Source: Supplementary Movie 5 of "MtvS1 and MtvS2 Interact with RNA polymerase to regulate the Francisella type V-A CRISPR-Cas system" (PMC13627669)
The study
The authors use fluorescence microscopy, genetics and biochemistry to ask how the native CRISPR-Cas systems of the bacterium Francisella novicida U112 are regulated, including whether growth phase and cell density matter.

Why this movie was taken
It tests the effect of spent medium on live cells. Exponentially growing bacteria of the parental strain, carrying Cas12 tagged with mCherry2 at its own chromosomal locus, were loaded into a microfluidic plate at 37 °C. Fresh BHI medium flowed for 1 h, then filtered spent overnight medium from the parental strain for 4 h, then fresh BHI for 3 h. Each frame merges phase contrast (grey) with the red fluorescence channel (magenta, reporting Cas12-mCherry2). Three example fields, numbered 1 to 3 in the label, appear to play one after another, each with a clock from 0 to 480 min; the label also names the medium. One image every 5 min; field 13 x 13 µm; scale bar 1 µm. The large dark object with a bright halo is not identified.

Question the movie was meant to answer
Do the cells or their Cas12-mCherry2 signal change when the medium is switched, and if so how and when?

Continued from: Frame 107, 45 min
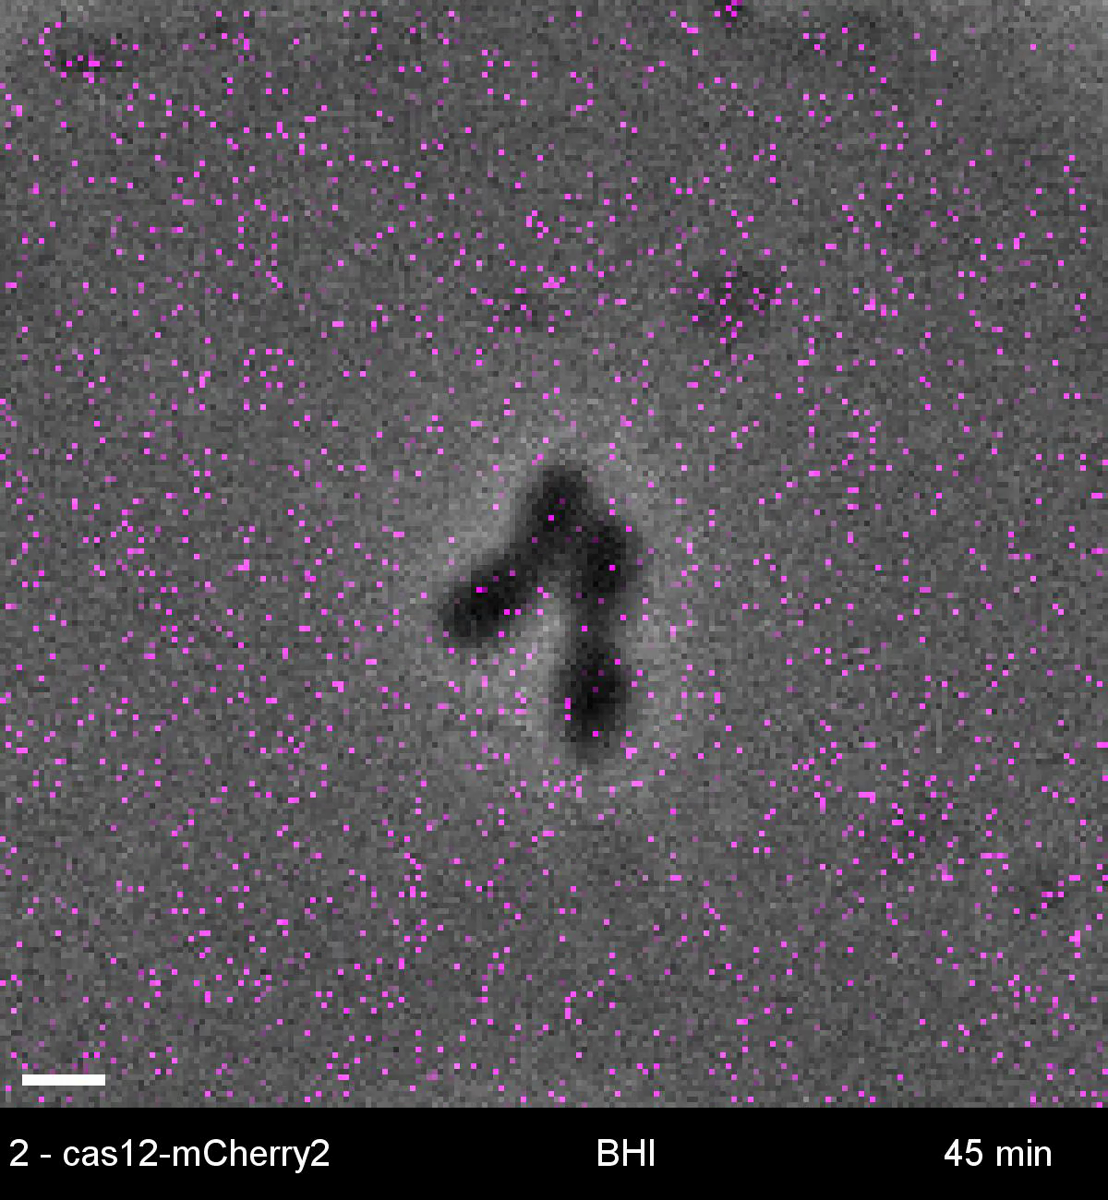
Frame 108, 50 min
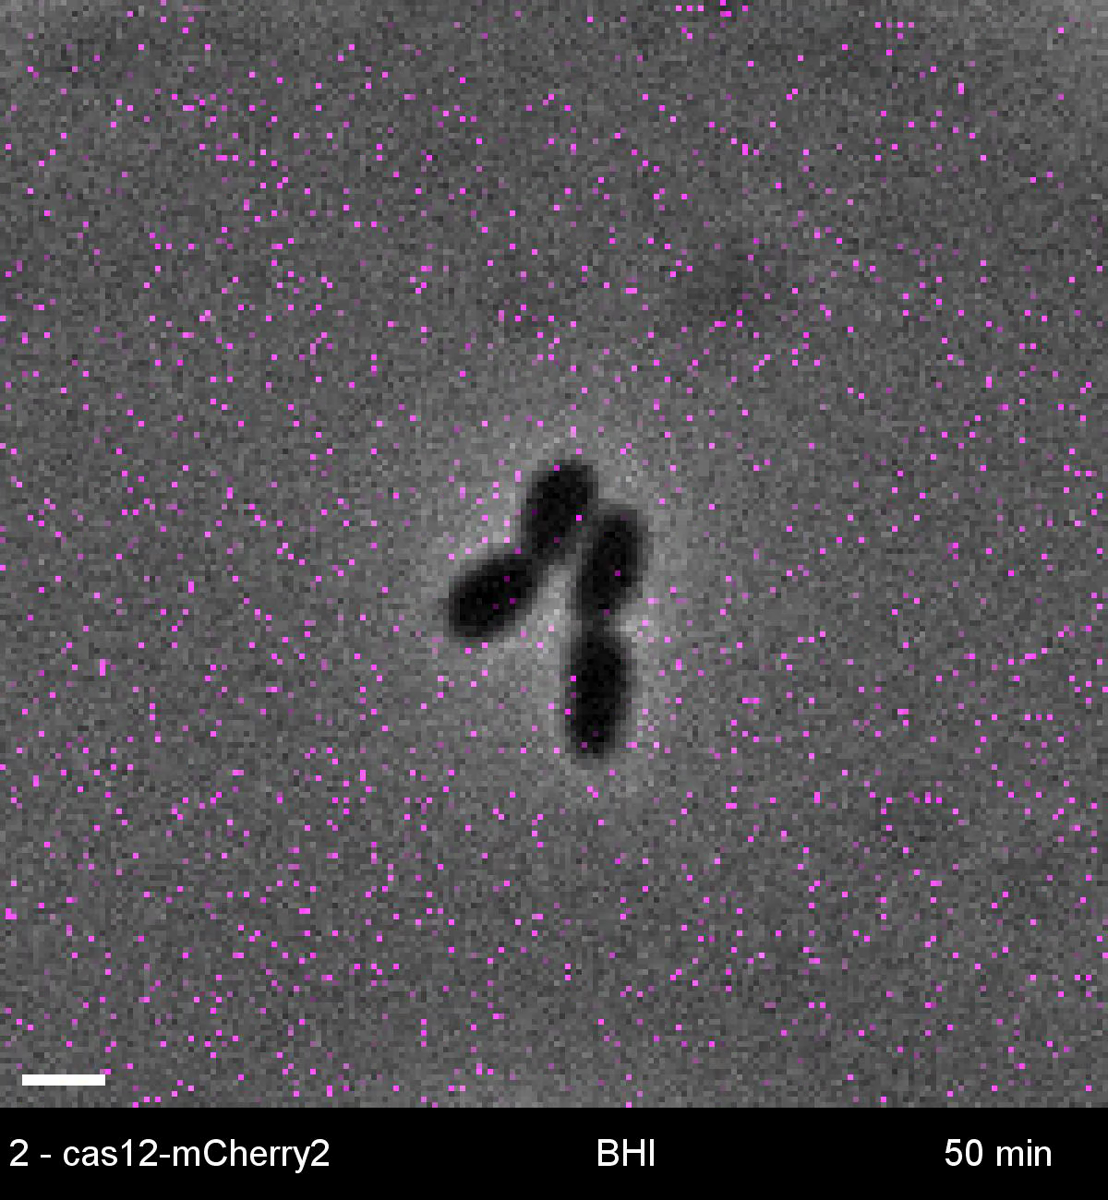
The second lineage is finishing its division, so four short rods, each about 1.2–1.5 µm long, will probably meet the spent medium. Its two halves now have rounded outer ends and meet at an angle across a narrow waist. They are still connected or touching there, so phase contrast cannot show whether septation is complete. The bend fits daughters hinging at the division site as envelope constriction finishes, though crowding from the neighbouring pair could contribute. The neighbouring sisters, which divided about 20 min earlier, remain end to end and are slightly longer, as expected from their head start. Sharper focus explains much of the clearer waist and darker cells, so little of this 5-min change can be called growth.

Cas12-mCherry2 stays undetectable: the few specks over the cells are no denser than in the medium. Low signal therefore persists through active division in BHI, just before the switch.

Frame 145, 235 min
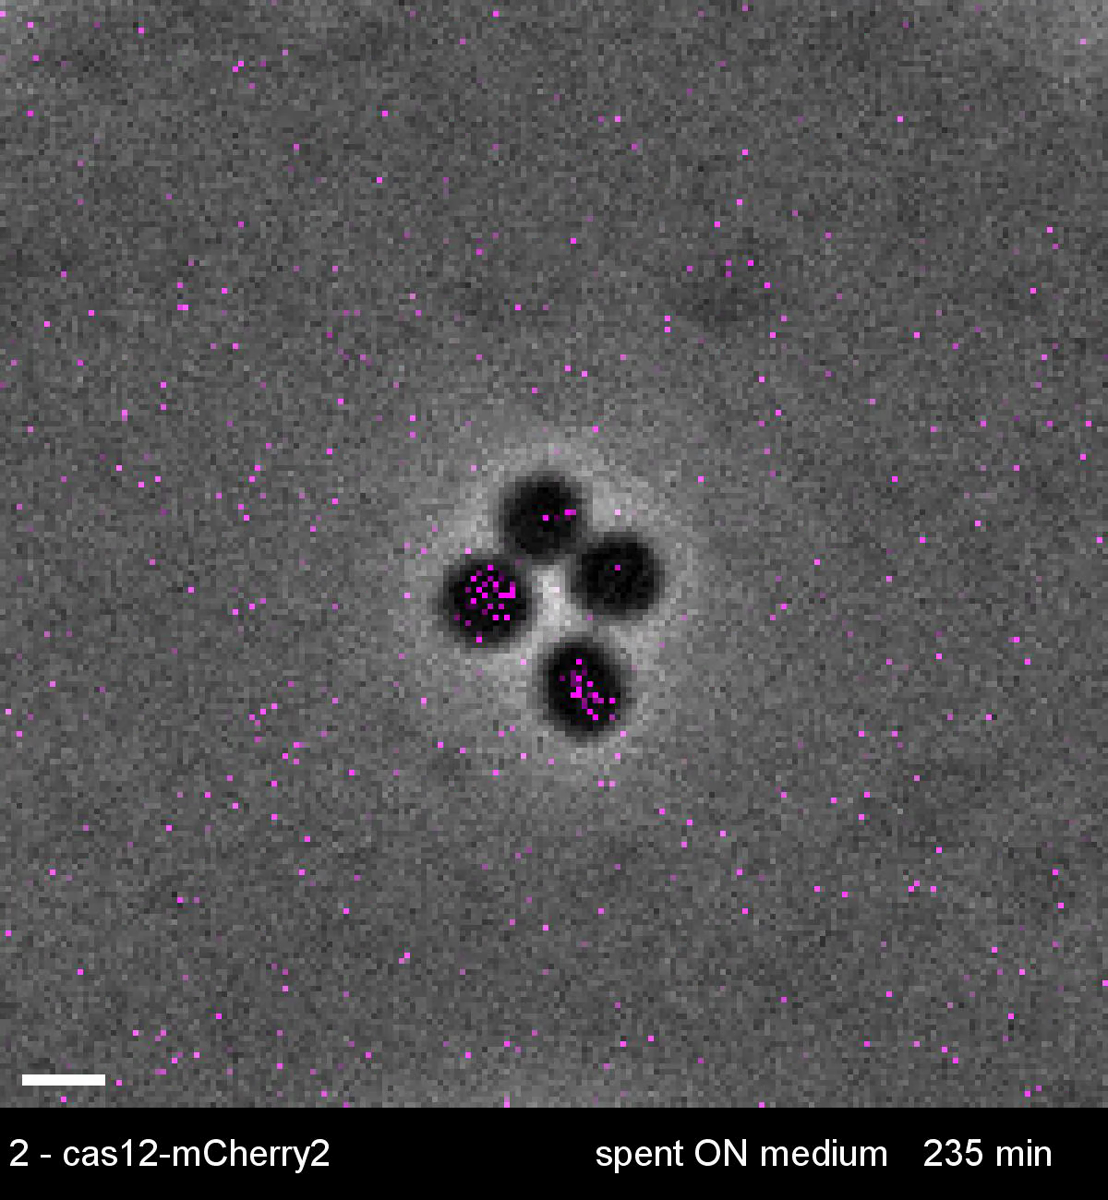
In spent medium all four cells change shape within minutes, stop dividing and then round up, while three of them accumulate Cas12 to different degrees. Between 65 and 75 min each cell shortens by about a fifth to a quarter (for example 1.9 to 1.4 µm) and widens from about 0.65 to 0.8 µm, and net growth in area stops. Area changes little and the cells stay short of their earlier length next, so this is not just focus; a change in turgor or wall tension is a guess. In *E. coli*, spent medium also halts growth almost at once, before slow expansion (PMC9719910). Here only the left cell clearly re-lengthens, to about 1.7 µm by 120 min. Rounding is staggered: the top cell is nearly round by 145 min and the right by about 185 min, while the left stays a rod past 175 min before becoming a sphere about 1.1 µm wide. The lower remains slightly oval.

Cas12-mCherry2 emerges in the lower cell around 105 min and is dense by 205 min. In the left cell it builds from about 145 min, before rounding, so sphere formation does not simply cause the rise. The top cell shows a weak, intermittent signal from about 145 min, and the right cell none, although both round. Sisters thus differ in degree, as in field 1, and the display threshold exaggerates the contrast. Background specks become sparser meanwhile, so raised background cannot explain the clustering.

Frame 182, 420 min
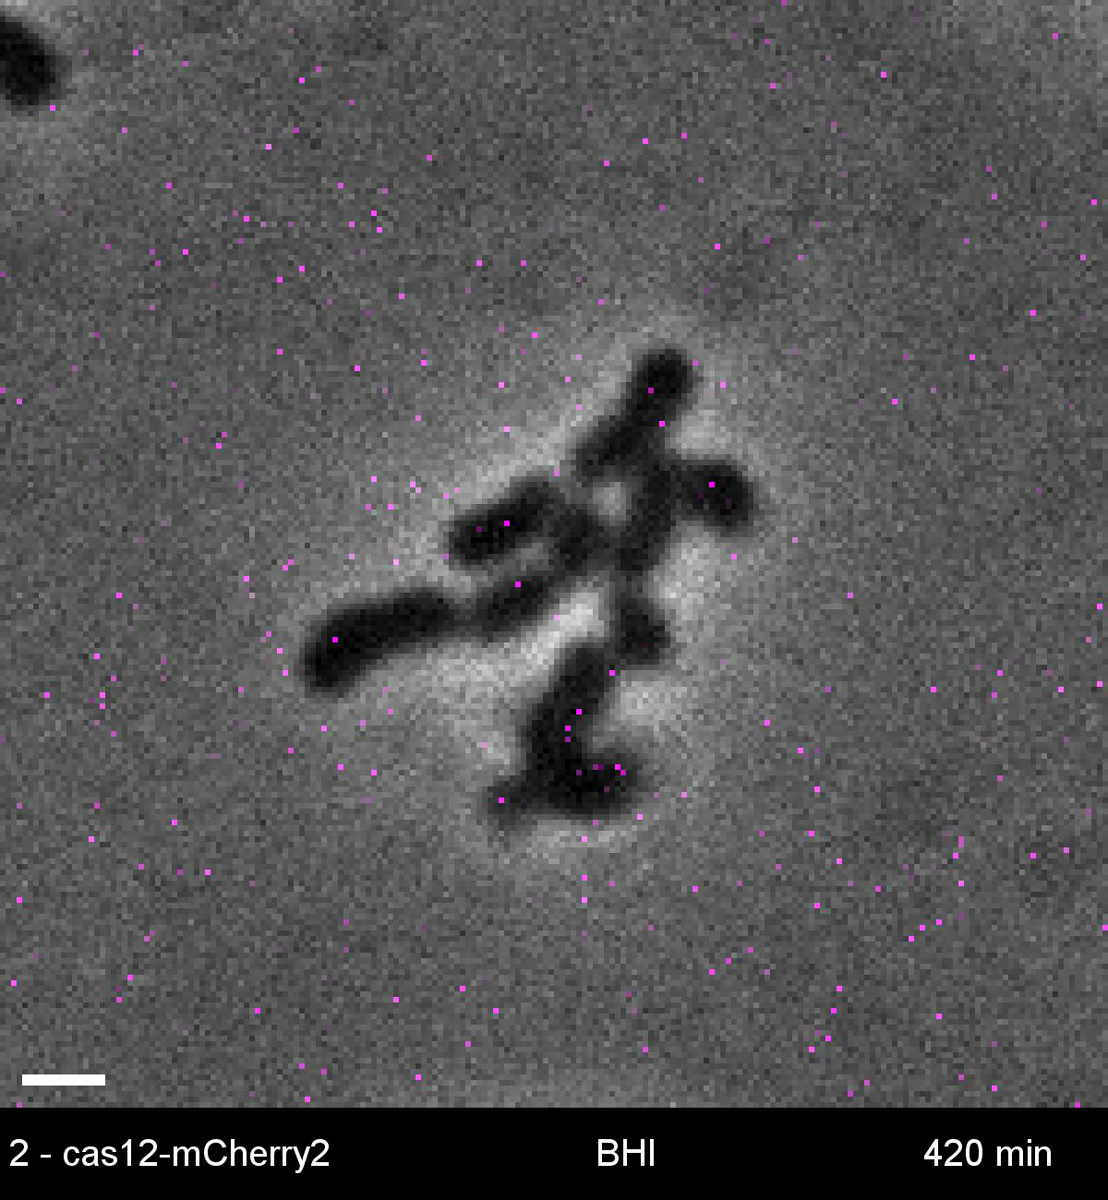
Fresh BHI returns all four spheres to growth and division, while Cas12 in the responders falls close to background. They stay round and phase-dark to about 300 min, with signal still clustered in the left and lower cells, then enlarge and begin elongating by 315–325 min. Three become rods by 360 min, and two of these have visibly divided by 390 min. Bright and dim cells restart together, so high Cas12 neither prevents recovery nor is needed for it. The lower cell instead grows three corners by 325 min, when it is still barely larger than the sphere, and these extend into arms that make a branched form by 420 min. Because the corners precede enough growth for division, it probably reopened wall growth at more than one site; unseparated daughters may contribute later.

Cas12-mCherry2 thins quickly. By 320–335 min the lower cell is only about 20% larger, yet has lost more than half of its bright area; the left cell keeps a smaller cluster until 360 min and loses it around division. The fall outpaces dilution even allowing for the display threshold, so degradation or some other loss probably adds to it. Bleaching is a weaker explanation, since field 1's bright cell held its signal on the same 5-min schedule. A few pixels persist in the branched form at 420 min. The distant cell probably arrived from elsewhere.

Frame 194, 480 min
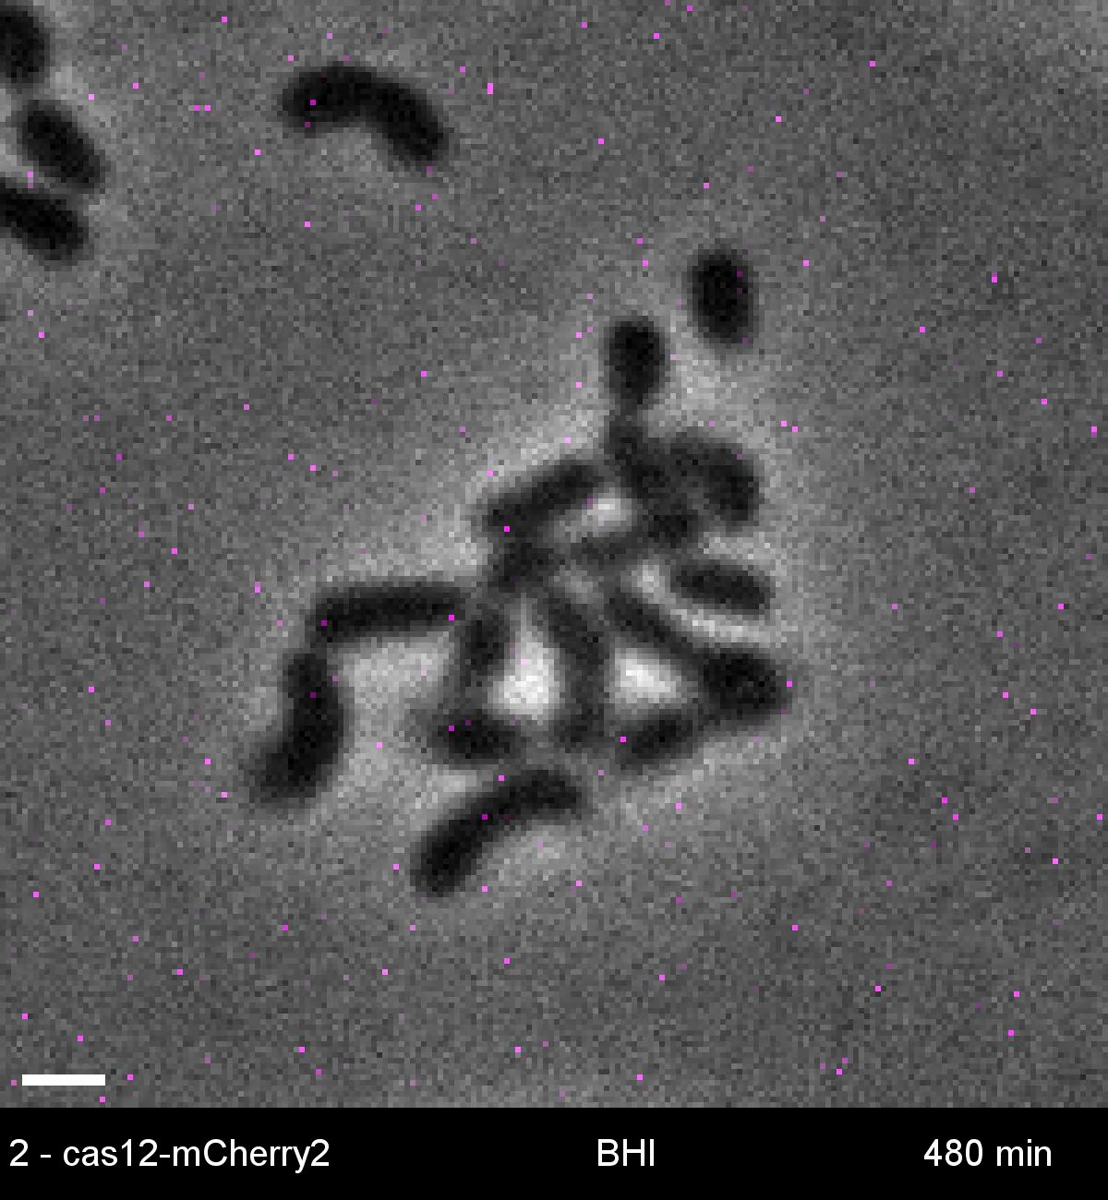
Fresh BHI now sustains rapid division, so the four founders become a loose cluster of roughly 15 or more cells; overlap prevents an exact count. The branched form separates at its junctions into ovals and rods by 430–450 min, so septa formed across the arms and the misshapen cell still produced daughters of near-normal width. This fits growth from several sites followed by division, and shows that the odd shape was a passing stage and not lethal. On the right, a rod lengthens by 460 min and has split by 470 min. Many daughters stay in contact, and the chains fold against each other, leaving pockets of medium between them. The cell seen away from the cluster at 450 min also grows, from about 1.4 to over 2 µm by 480 min.

Cas12-mCherry2 persists only as a few pixels in the descendants of the branched cell up to about 455 min, and no lasting cluster follows, consistent with the remaining protein being divided among daughters. Crowding alone does not visibly raise Cas12 here, but flowing medium probably removes released products, so this does not rule out density signalling.

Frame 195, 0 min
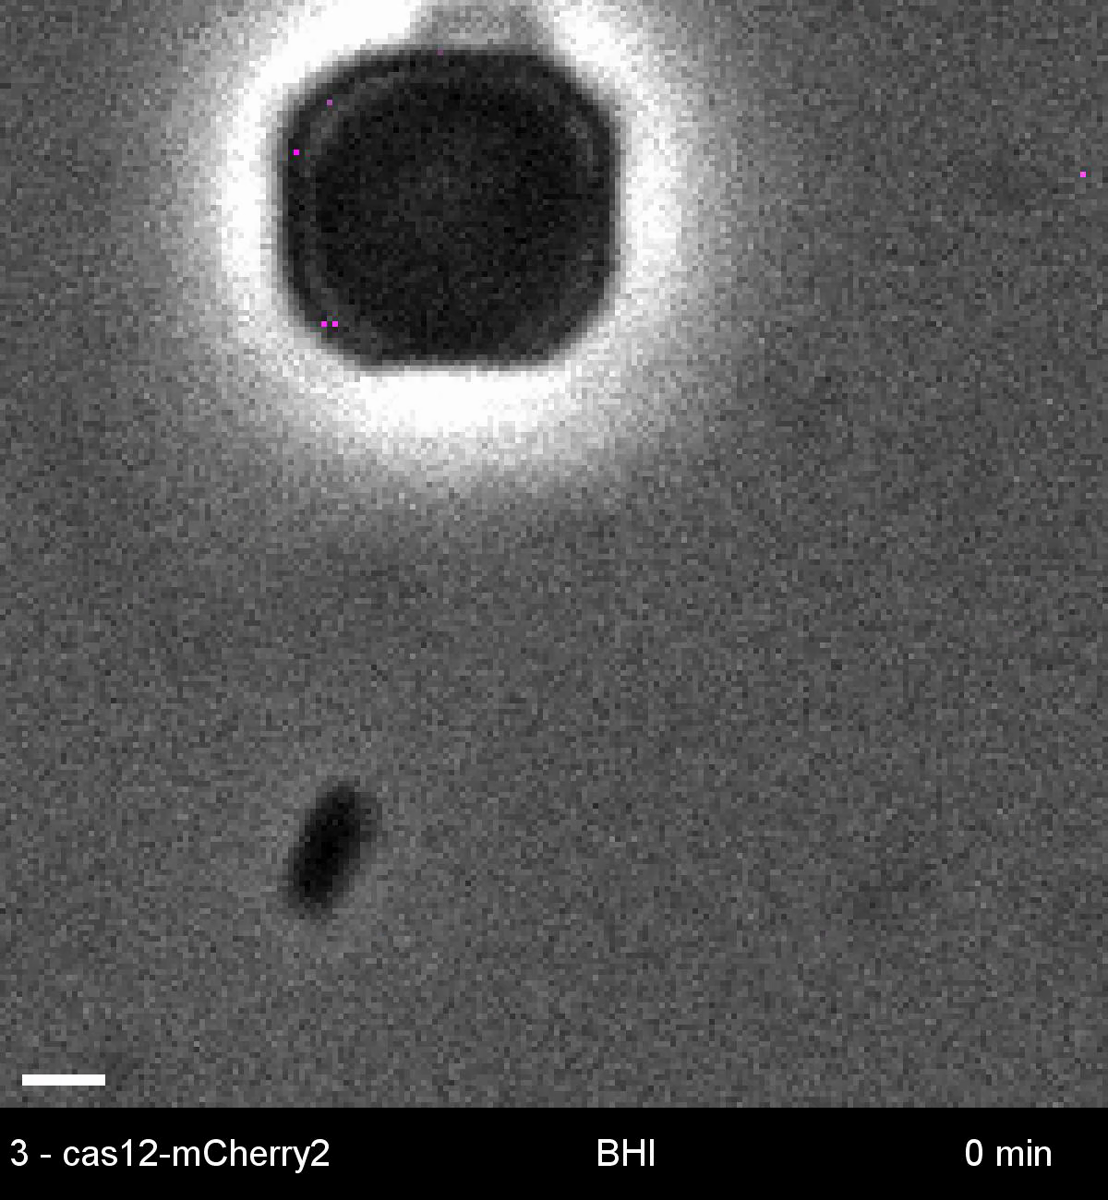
The movie moves to a third field at the start of the experiment, so the dense cluster has not been lost. A lone *F. novicida* rod begins in fresh BHI with no detectable Cas12. It is straight, about 1.7 µm long and 0.7–0.8 µm wide, with no clear constriction, much like the field 2 founders. Those divided within roughly 30–50 min, so this cell will probably also divide before or near the switch at 60 min, although one frame cannot show that it is growing. If it does, its daughters can test again whether siblings respond unequally to spent medium.

No Cas12-mCherry2 pixels lie within the rod, so all three fields share the same low starting point. The few specks fall on the large object or in the medium and are probably noise. They are again far sparser than at 480 min in the previous field, supporting the view that many isolated late pixels are raised background and not residual Cas12.

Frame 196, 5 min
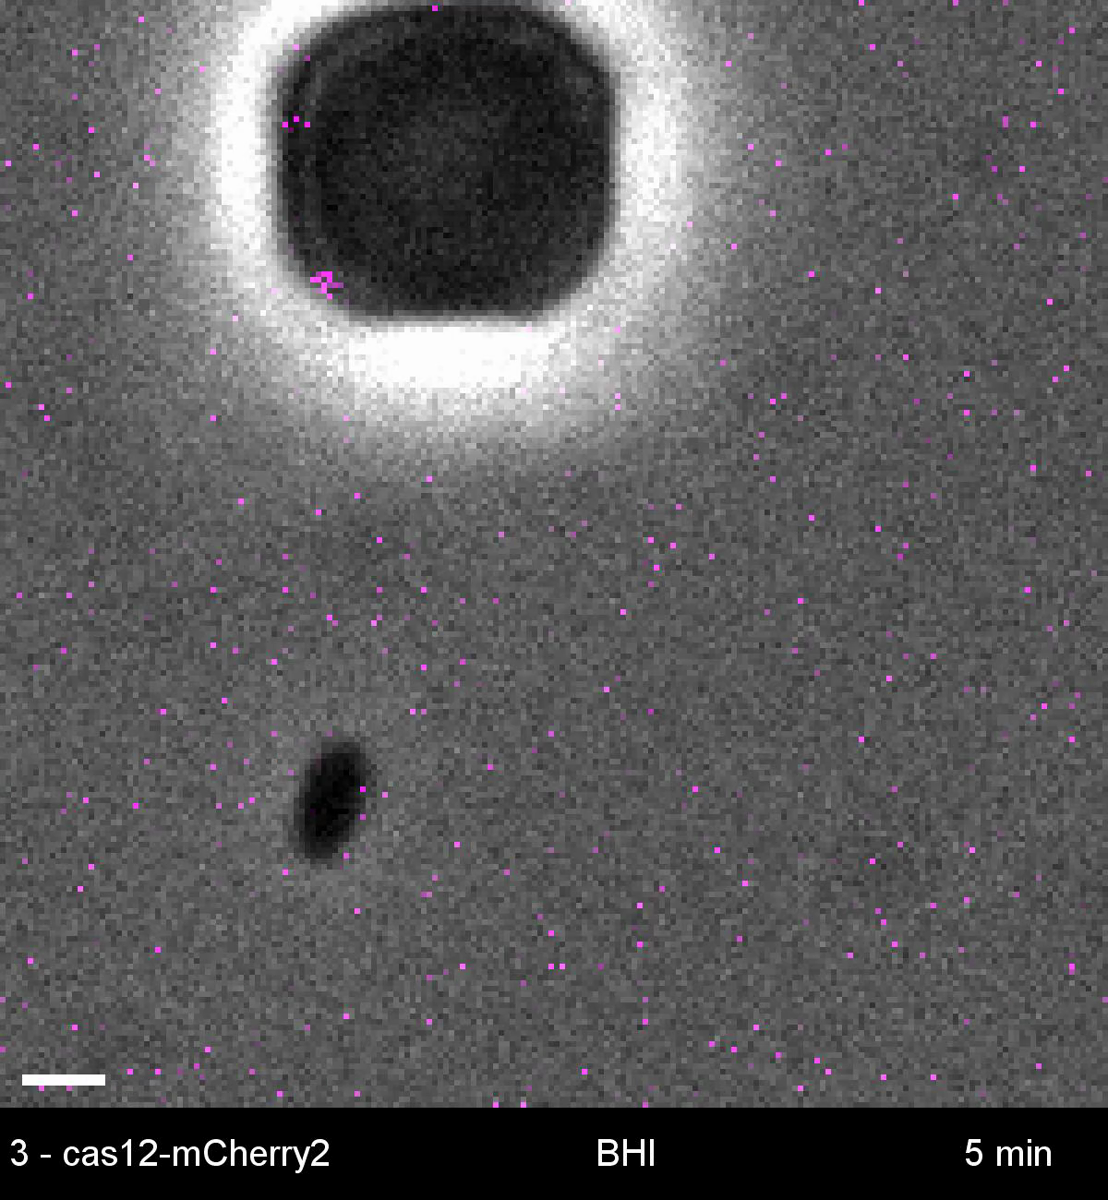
The founder shows no division and no detectable Cas12 accumulation after another 5 min in fresh BHI. It looks shorter and more oval, about 1.5 µm long against 1.7 µm before, but growth cannot explain a shortening. A slight tilt of one pole away from the focal plane or a change in focus is the likeliest cause. Real shrinkage, for example from an osmotic adjustment after loading, is possible but would need to persist in later frames. The cell and the large object moved together, so this bacterium is not swimming.

The Cas12-mCherry2 channel has filled with isolated specks across the medium, as it did early in the other two fields, and only one or two touch the cell's edge, so this is raised background. One correction: the pixels at the object's lower edge recur there, travel with it and now form a cluster, so at least that spot is probably weak fluorescence of the object or attached material, not random noise.

